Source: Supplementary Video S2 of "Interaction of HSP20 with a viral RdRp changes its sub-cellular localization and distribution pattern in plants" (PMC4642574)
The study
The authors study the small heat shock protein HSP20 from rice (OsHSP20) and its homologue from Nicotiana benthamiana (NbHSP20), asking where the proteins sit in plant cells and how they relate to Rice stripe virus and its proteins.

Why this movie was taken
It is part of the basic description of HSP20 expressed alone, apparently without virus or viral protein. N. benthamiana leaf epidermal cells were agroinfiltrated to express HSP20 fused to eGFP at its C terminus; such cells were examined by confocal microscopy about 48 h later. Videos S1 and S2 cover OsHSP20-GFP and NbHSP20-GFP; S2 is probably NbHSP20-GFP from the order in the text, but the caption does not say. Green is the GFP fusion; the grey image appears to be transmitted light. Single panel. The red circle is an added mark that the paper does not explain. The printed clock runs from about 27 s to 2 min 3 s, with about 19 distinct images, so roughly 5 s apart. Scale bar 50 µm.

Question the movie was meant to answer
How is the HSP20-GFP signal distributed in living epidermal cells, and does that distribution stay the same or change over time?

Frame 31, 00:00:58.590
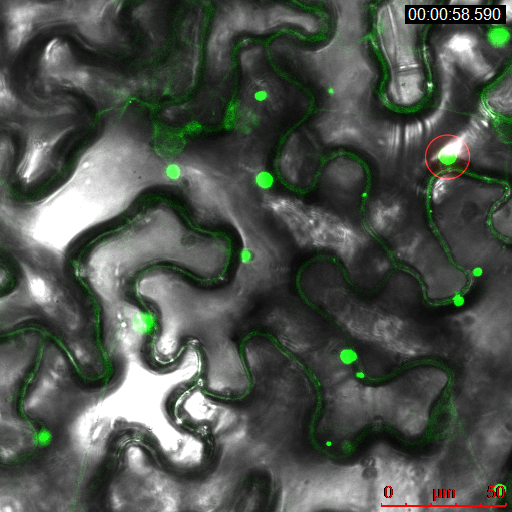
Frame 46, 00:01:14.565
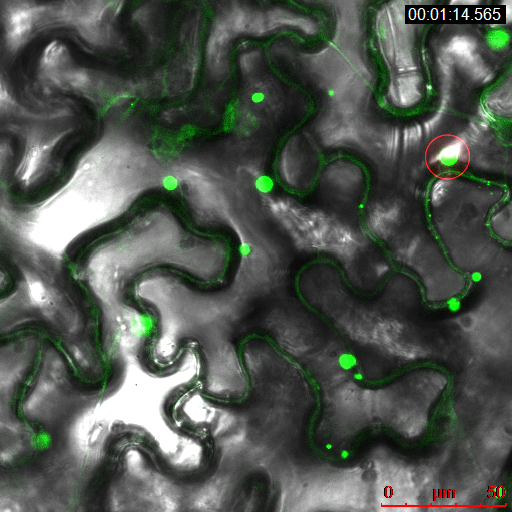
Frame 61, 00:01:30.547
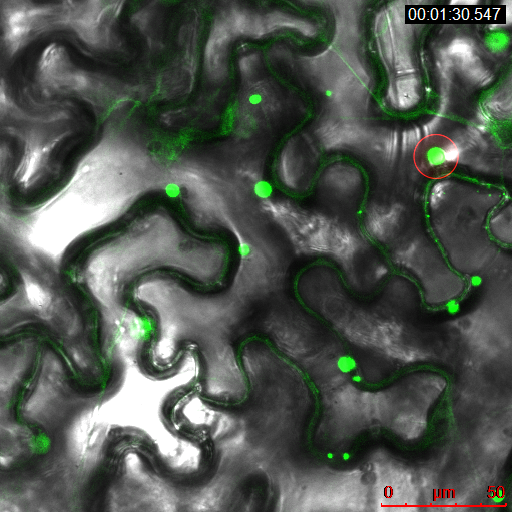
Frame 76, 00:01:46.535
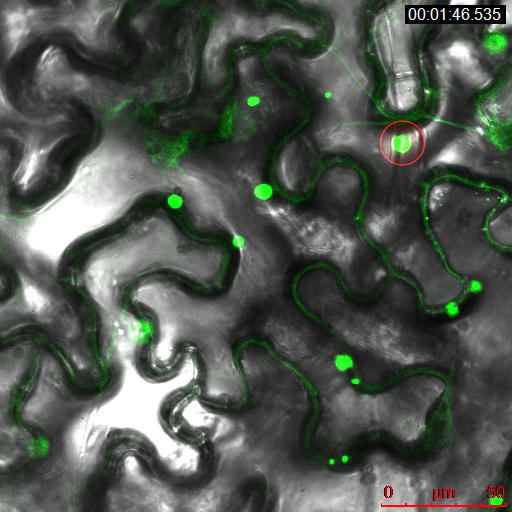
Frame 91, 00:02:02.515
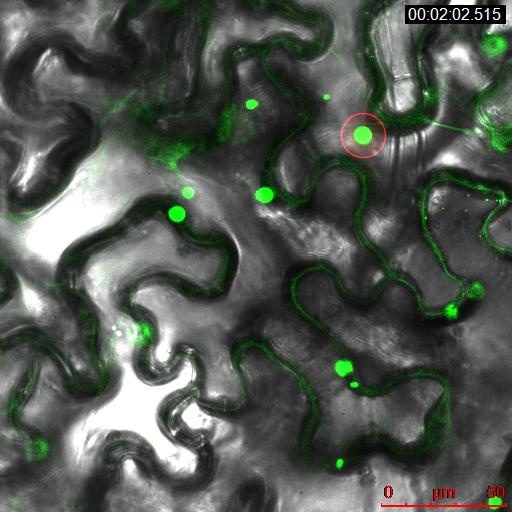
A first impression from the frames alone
Some large stationary bodies reveal internal texture or a darker centre, unlike the compact travelling ones. Seen: late in the movie the upper right corner body shows a darker centre, the body beside the left air space is mottled with a dim side, and the lower left body has uneven interior signal. The circled and left-lobe travellers remain smooth and compact. The mottled body keeps its place next to small refractile granules, and a fine strand passes close by from about 1:04. Known: nuclei in pavement cells are often anchored by strands, surrounded by plastids, and can exclude a soluble fusion from the nucleolus. Inference: the bodies may be two classes, some nuclei or shell-like structures and some solid assemblies; the notes treat them mostly as one class. Saturation early on, bleaching, focus and the bright transmitted background could also create this contrast.

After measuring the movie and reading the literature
Smooth versus hollow bodies: overexposure hides the answer
A few bright HSP20-GFP bodies look mottled or hollow late in the movie, but every smooth one is still overexposed, so the movie cannot show two kinds of body, and whether the hollow look is optical or real remains open.

The tests that would settle this, an unsaturated z-stack with a nuclear stain, do not exist here, and one test I could run went against a simple focus explanation. A simulated solid sphere in a confocal showed almost no dark centre when defocused (0.03 or less in 8 of 8 cases), whereas hollow spheres did.

The movie shows leaf epidermal cells with HSP20-GFP in thin cytoplasm and many bright round bodies. The first reader saw large, non-travelling bodies become mottled or dark-centred while travelling ones stayed smooth, and suggested two classes.

The comparison fails. I followed 12 bodies. Seven stayed clipped, travelling and non-travelling alike; a clipped disc looks smooth whatever its interior. Four lost their clipping and all four looked uneven. The remaining one was nearly unclipped throughout its track and had no dark centre. So smoothness follows exposure in this set, and the movie cannot tell whether smooth bodies are solid.

The texture itself is real but narrower than stated. A measured dark centre is present in two bodies: the upper-right one (dip 0.39) and a small granule the reader did not list (0.27). The left and lower-left bodies are uneven by eye and in the authors' GFP-only Figure 3C, but gave no clear central dip. Some of the left body's mottling is transmitted light.

What causes the dark centres is untested. Focus does change: cytoplasm fades on the left while brightening on the right, and the authors say granules often leave the focal plane. In Video S1 one clipped granule turns into a bright spot with a faint shoulder. That makes an optical origin, perhaps lensing by the granule or tissue, my leading reading at about 50%. Against it stand the simulation; the absence of a dip in 5 of 5 S1 bodies that lost clipping; widening at a fixed level in only 2 of 4 S2 bodies; and the small granule changing where nearby cytoplasm was coming into view.

A granule with a real cavity or shell has about 30%: as its mid-plane enters focus it would widen and show a dark core, although its rim should then stay brighter than seen. A nucleus among the listed bodies has about 12%; the paper reports no nuclear fluorescence, and the small granule shows the same change at smaller size.

The nearest paper is the source itself, which shows these bodies without describing their interiors. What is left is a caution about overexposed single-plane images and an open question about two dark-centred bodies.

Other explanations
Real cavity or shell in a granule: about 30%. For: hollow spheres are the only objects that gave a strong dip in the simulation; a shell passing from cap to mid-plane would also widen and reveal a dark centre, as the small granule does (inference); rings occur in the GFP-only Figure 3A still. Against: rim brightness falls from clipped to about 100-150, whereas a shell rim should stay bright at mid-plane; 0 of 5 S1 bodies show a dip.
At least one listed body a nucleus with dark nucleolus: about 12%. For: upper-right body about 10 µm across, steady width, central hole. Against: paper reports no nuclear fluorescence; bodies begin as clipped discs like the granules; the small granule shows the same change at smaller size. No nuclear marker; bodies per cell not countable.
Bleaching alone: about 3%. In-focus body flux does not fall (54.9k to 60.0k, a check, clipped so only a lower bound) and right-side cytoplasm brightens.
Transmitted-light mixing: explains part of the left body only.

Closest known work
Nearest: PMC4642574 (source, opened): same bodies and field; reports cytoplasmic granules changing focal plane; does not describe interiors. Left as new: only an undescribed hollow or uneven look in a few bodies, cause unknown.
PMC6987133 (opened by keyword): OsHSP20 follow-up; repeats that it forms cytoplasmic granules; no interior in the passages returned.
PMC4557086 (opened): out-of-focus fluorescent particles give diffraction rings; camera imaging of tracer particles, so only an analogy to a confocal.
PMC4379090 (opened): index mismatch degrades confocal focus and peak signal; no hollow granules.
PMC12594852 (not opened; abstract opening): hollow condensates of another protein with DNA.

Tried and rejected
Simple defocus of a solid granule as full cause: simulated and not supported. Earlier claim that S1 granules widen at fixed level: withdrawn after re-reading a check. Core/rim ratios on clipped pixels: unusable. Rotation test of disc patterns: listed bodies correlate best within 30 degrees of zero (0.59-0.88), the small granule mostly does not; suggestive only. S1 profile in a check was centred wrongly; replaced by a check. A check profiles beside (415,340) were pulled by a bright neighbour; not used. Missing and not runnable here: z-stack, nuclear marker, unsaturated raw GFP, bodies per cell. The S1 circled body reads as unclipped in a check, but the red overlay may lower its green value; not used.

